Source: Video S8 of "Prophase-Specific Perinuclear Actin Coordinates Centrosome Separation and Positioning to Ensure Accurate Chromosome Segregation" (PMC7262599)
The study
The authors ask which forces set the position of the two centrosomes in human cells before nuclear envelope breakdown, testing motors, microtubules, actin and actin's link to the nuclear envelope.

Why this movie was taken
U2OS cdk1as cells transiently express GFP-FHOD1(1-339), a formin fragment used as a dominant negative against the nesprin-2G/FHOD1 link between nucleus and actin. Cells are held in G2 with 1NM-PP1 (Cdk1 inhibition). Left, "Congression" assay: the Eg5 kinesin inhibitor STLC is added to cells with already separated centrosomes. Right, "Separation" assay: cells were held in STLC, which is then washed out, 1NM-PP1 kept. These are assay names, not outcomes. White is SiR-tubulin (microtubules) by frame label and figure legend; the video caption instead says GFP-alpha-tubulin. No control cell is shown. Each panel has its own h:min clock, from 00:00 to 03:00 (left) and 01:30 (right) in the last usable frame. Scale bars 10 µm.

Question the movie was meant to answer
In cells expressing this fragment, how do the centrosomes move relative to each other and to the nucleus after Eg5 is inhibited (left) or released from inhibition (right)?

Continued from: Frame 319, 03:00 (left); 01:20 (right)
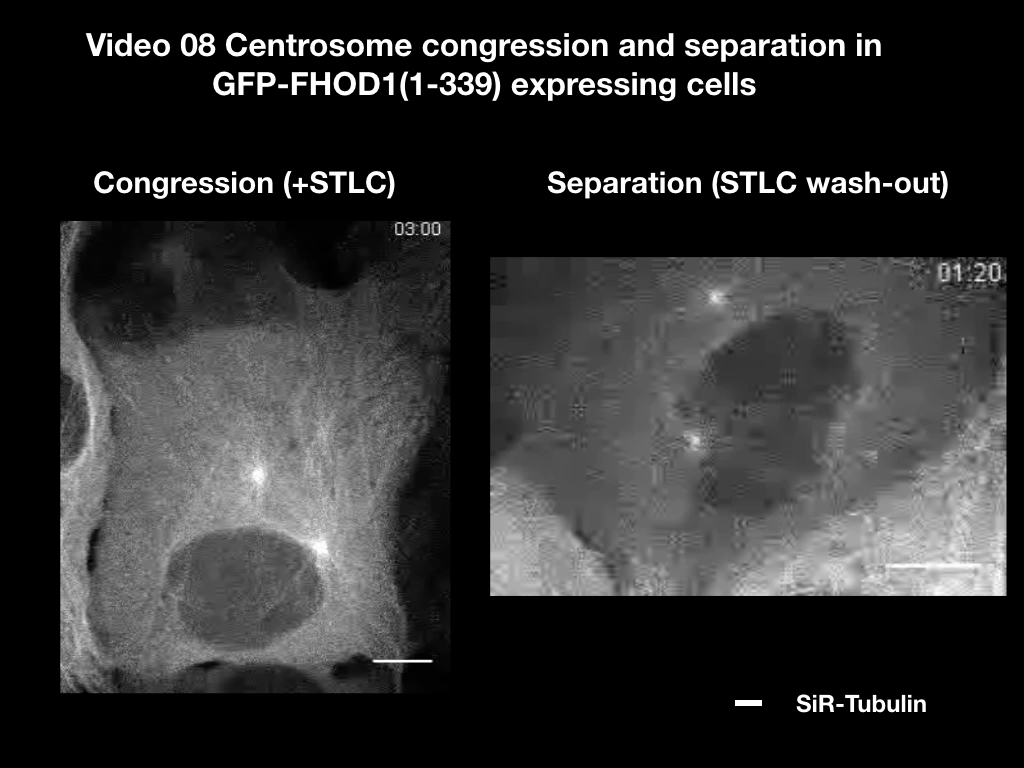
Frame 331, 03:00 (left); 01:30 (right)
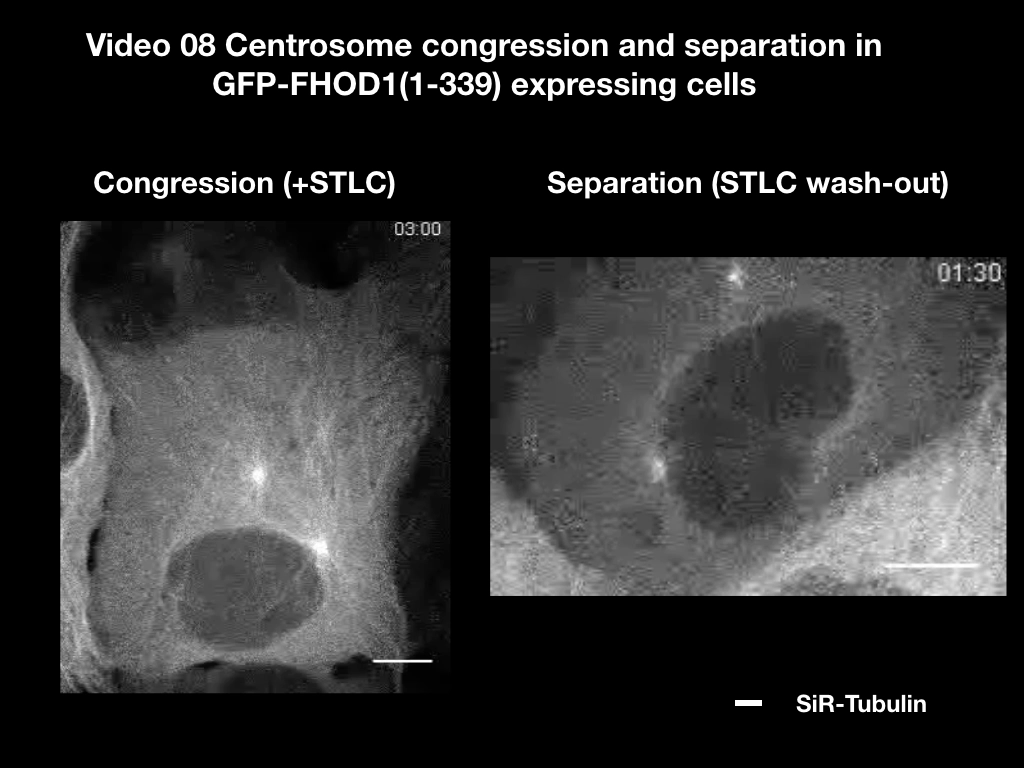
The separation cell resumes driving its centrosomes apart: spacing rises from about 16 to 19 and then 22 µm by 01:30, roughly 0.6 µm/min and its widest yet. The asters move in opposite directions, the lower about 5 µm and the upper 3 µm, so whole-cell drift cannot explain the gain. Released Eg5 probably contributes, but no bundle visibly bridges the asters, so cortical or dynein pulling could do part of the work.

The nucleus expands toward the lower aster, which stays at its rim, while the upper aster ends about 5 µm off it. Their angle widens only from about 80° to 105°, so separation does not require centrosomes to sit opposite each other or both touch the envelope. The pale band between the lobes fades, perhaps because the groove relaxed once the aster had crossed, or through focus.

Tubulin exclusion shows that the nucleus is still intact. Under this fragment, separation is thus robust and even loosely contained: in two control cells of the same study, separating centrosomes reached only about 10 to 12 µm and stayed within or at the nuclear outline. Congression, still held at 03:00, was slow and partial. Both differences fit a lost restraint from nesprin-2G-linked actin, but single cells cannot prove it.

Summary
In G2-held cells, Eg5 slides antiparallel microtubules apart and pushes the centrosomes away from each other. Microtubule pulling, dynein, actin and the nucleus may oppose or guide that push. In the congression cell, the centrosomes started about 25.5 µm apart across the nucleus and came to about 21.5 µm within ten minutes. They then stayed at 21 to 24 µm until about 02:05, despite STLC and a large margin retraction at 00:50. The nucleus then slid out from between them. Spacing fell to about 21 µm at 02:15 and 17 µm at 03:00, with one aster at the nuclear rim and the other about 9 µm away.

In the separation cell, the pair stayed about 3 µm apart until 00:10, then parted quickly to about 14.5 µm by 00:30 and 16 µm by 00:45. One centrosome crossed the nuclear face, and the other followed a similar path at about 01:10. Spacing dipped, then reached about 22 µm at 01:30. Both nuclei still excluded tubulin in their last frames.

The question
The movie answers this partly. After Eg5 inhibition, the centrosomes lost about 4 µm early, perhaps with a change of focal plane, held their spacing for about two hours (00:10 and 00:45), then approached slowly and incompletely as the nucleus moved off (02:15 and 03:00). After STLC wash-out, they separated strongly, mostly between 00:15 and 00:30, and were widest at 01:30. In neither cell did they stay opposite each other: their final angles around the nucleus were about 60° or less and 105°.

Control cells in the study's other movies behave differently. In one, centrosomes about 12 µm apart met near the nuclear centre about an hour after STLC. In two others, separating centrosomes reached about 10 to 12 µm and stayed within or at the nuclear outline. The fragment therefore does not abolish separation, and the cells here fit weaker congression and looser containment by the nucleus. This could reflect the lost nesprin-2G/FHOD1 link, but starting spacing, cell shape and cell variation differ too. There is one cell per assay, no control alongside, and neither GFP-FHOD1 nor actin is visible.

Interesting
1. The congression nucleus moved many micrometres independently of the asters, and the late approach coincided with its leaving. It need not be a barrier, since control centrosomes meet over or beneath the nucleus. In other U2OS cells, dynein holds centrosomes to the nucleus and kinesin-1 pushes them apart when dynein is lost [PMC2850381]; in RPE-1 cells, the LINC complex helps load dynein on the envelope [PMC10791920]. A weakened tether is therefore possible here. The slip is clear, but its cause is a guess. Tracking envelope dynein and nuclear slip in many control and fragment-expressing cells, with and without kinesin-1, would test this.

2. Each nucleus transiently carried a tubulin line or pale band (left 02:15; right 00:00 and about 01:10), and the right-hand centrosomes crossed the nuclear face nearby. Microtubules may lie in envelope grooves that guide centrosomes. I have low to moderate confidence, because one plane cannot separate a groove from overlap. 3D imaging with a lamin marker, with and without dynein inhibition, would test it.

3. The congression asters looked more radial from about 01:50, and tubulin around the upper one rose by about a quarter from 01:30 to 03:00 while the general cytoplasm stayed steady. Nucleation may rise during prolonged G2, or SiR-tubulin, a taxane-based probe, may have stabilised microtubules. Confidence in a real increase is low: the dark nucleus also moved away from that aster, the aster centres are close to display saturation, and the lower aster changed little. Gamma-tubulin and EB3 imaging without SiR-tubulin would distinguish these.

